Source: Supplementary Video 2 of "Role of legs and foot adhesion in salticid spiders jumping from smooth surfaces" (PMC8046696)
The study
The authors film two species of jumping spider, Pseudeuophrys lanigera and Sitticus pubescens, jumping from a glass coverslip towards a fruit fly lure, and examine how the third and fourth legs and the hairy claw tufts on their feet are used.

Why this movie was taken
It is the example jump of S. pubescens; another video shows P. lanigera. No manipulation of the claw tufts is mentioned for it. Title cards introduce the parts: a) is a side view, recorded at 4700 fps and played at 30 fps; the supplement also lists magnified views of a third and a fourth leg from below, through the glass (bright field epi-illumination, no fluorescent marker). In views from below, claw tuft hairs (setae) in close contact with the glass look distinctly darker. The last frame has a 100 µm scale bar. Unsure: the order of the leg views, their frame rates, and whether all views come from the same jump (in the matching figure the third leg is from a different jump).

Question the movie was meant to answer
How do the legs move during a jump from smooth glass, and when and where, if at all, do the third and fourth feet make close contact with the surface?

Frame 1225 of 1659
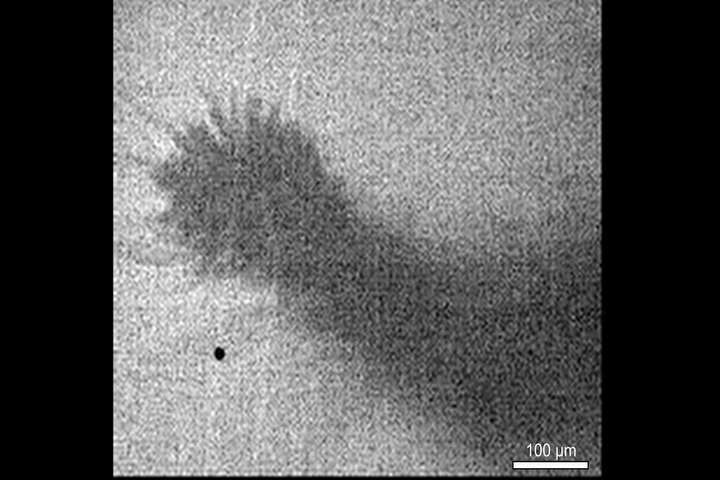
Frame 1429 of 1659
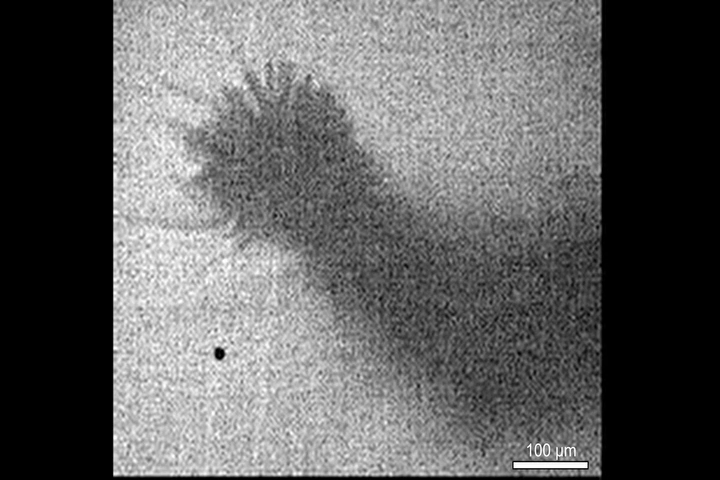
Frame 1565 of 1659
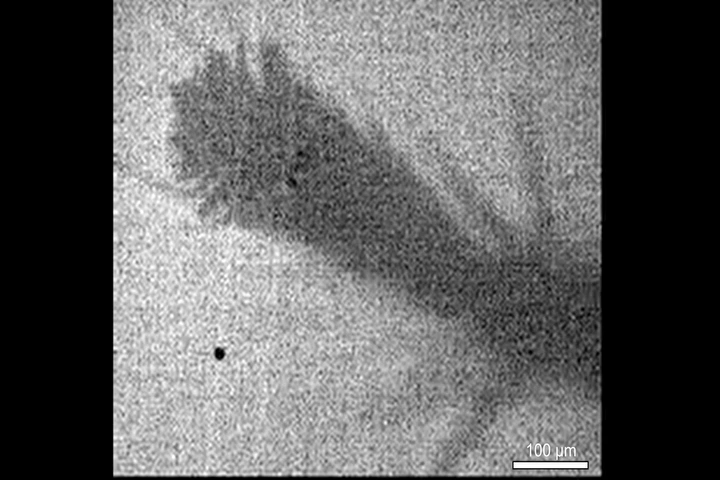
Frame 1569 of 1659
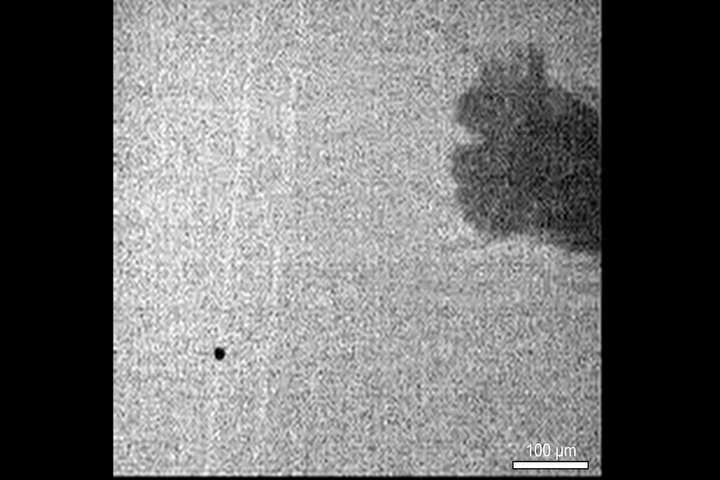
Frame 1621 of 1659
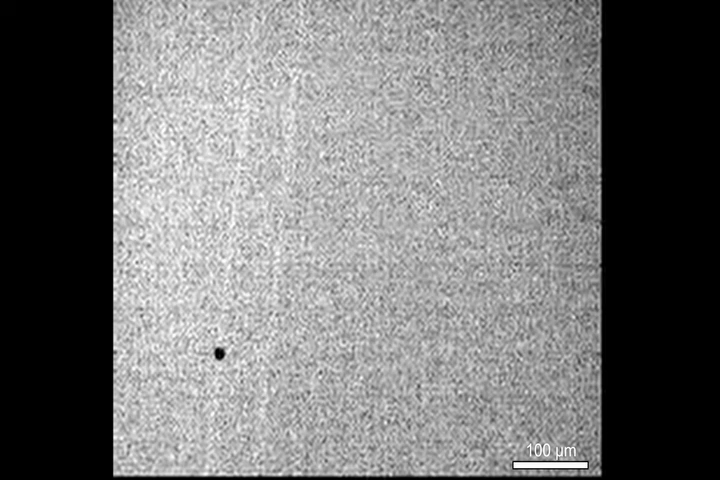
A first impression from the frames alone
Close contact forms only during thrust, in the proximal tuft rather than at the splayed distal fringe, then survives on one side. Frames: no dark spots stand out in 1225-1429. Small dark spots are present proximally at 1528, and a one-sided cluster remains at 1565, well behind the distal margin. All are gone at 1569. Established elsewhere: in climbing tarantulas, proximal hairs contact when a leg pushes and claw tufts when it pulls. Inference: S. pubescens may divide its foot into pushing and pulling zones. The last one-sided cluster may be a pivot about which the tarsus swings by about 30° before release. Noise could hide contacts at the fringe.

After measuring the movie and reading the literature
Jumping spider's hind foot grips with its heel
In one filmed jump from glass, hairs near the base of a jumping spider's hind-foot pad touched down only during the kick, and the last few let go on one side just before take-off; the paper already describes and pictures this.

What cannot be tested here: forces, selective removal of proximal setae, and higher-contrast imaging during a jump. The reader's idea that the last cluster is the pivot was tested and came out mostly against.

A spider kicking off from glass with backward-pointing hind feet has a problem: foot hairs that hold when pulled tend to let go when pushed. The reader noticed that in the fourth foot of S. pubescens, dark spots appear only during the kick, near the base of the tuft, and a few survive on one side.

In this one clip the pixels bear that out. Before the kick, spot area is at noise level, about 0.05% of the foot. It climbs from frame 1516, as the tarsus starts its fast swing, peaks at 1.05% at 1552, is still 0.91% at 1561, and is gone by 1570. Typical spots sit 90-106 px behind the tip, though single weak ones lie nearer. Artificial spots as dark as the real ones were recovered 97-100% of the time near the margin; fainter ones were often missed, so faint fringe contact remains possible. Left and right spots coexist to 1561; only the right pair is left at 1564, a single decoded frame.

The proximal-pushing reading is well supported. The pivot is not: of about 34° turned from 1540 to 1564, about 22° came with contacts on both sides. The fitted centre does lie near the right cluster, but shifts with the frames chosen, and the tuft itself stays put, so peeling with a tarsal hinge explains it as well (inference).

In Video 1, the pushing fourth leg of P. lanigera also shows spots only during thrust (baseline at most 0.10%, peak 0.35%), mainly at the tuft base, with one farther out. Its pulling third leg peaks at 2.35%, with three spots fixed while the leg swings. The third leg of S. pubescens is weak and unclear. Video 3 has only side views.

The source paper already says this. Fig. 3 is this recording, with arrows on the proximal contacts, including the shrunken cluster before take-off. The abstract names the proximal/distal division, the text gives 13 jumps by 10 animals and adds that distal setae touch first in some, and Figs 4-6 give more jumps and hair orientations. The last unopened supplement is a camera sketch. Comparable divisions are known in tarantulas and mantises.

Only the one-frame, one-sided release is left over. I score this as real and already in the paper.

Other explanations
1) Noise or compression: rejected; about 20-fold rise, same spots across frames; 0.02. One immobile blob at (327,158) is probably fixed-pattern noise.
2) Focus or tilt, hairs merely nearing the glass: not fully excluded by bright field. Against it, spots hold within about 2 px while the tarsus swings; 0.07.
3) Comparable fringe contact hidden by noise: excluded for spots as dark as those seen, not for faint ones; 0.1.
4) The last right-hand cluster is a true pivot: for it, the fitted rotation centre is (284,163) for 1540-1561 (residual up to 16 px) and (285,146) for 1558-1564 (residual up to 4.5 px), about 8-35 px from the cluster. Against it, other windows move the centre to (278,151) and (256,123), most of the swing precedes the one-sided state, and the tuft as a whole stays still, so a hinge at the tarsal tip fits equally; 0.15.
5) Ordinary peeling with the jump-facing side last: simplest account of the ending; 0.75.

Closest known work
Nearest, opened: PMC8046696 (source): same recording, same conclusion; left as new is only the one-frame one-sided release and the rotation-centre question.
PMC4736027 (tarantulas, passages opened): push/pull split, but scopula versus claw tuft, in climbing.
PMC11852473 (mantises jumping from glass with proximal heel pads, passages opened): same principle in smooth pads.
Abstract only, not opened: PMC3859514 (stick insect heel and toe pads), PMC4641605 (ants, heels and toes), PMC5454290 (leafhoppers jumping from glass).

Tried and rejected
First dark-pixel count included the image border and dirt dot (false baseline about 1250 px); replaced. Single-reference and three-ring axis fits agree on the later swing but differ by up to about 35° in absolute angle and disagree on direction of early motion (1516-1525), so angles are approximate. Fringe patch tracking gave near-zero motion (mostly 0.83-0.98 correlation) and failed at 1567; fixed-pattern noise may contribute. Left/right split relative to the axis was unstable because the axis crosses the right cluster. Rotation-centre fits for 1516-1540 had residuals up to 33 px and were not used. S. pubescens third-leg count was too unsteady to use.

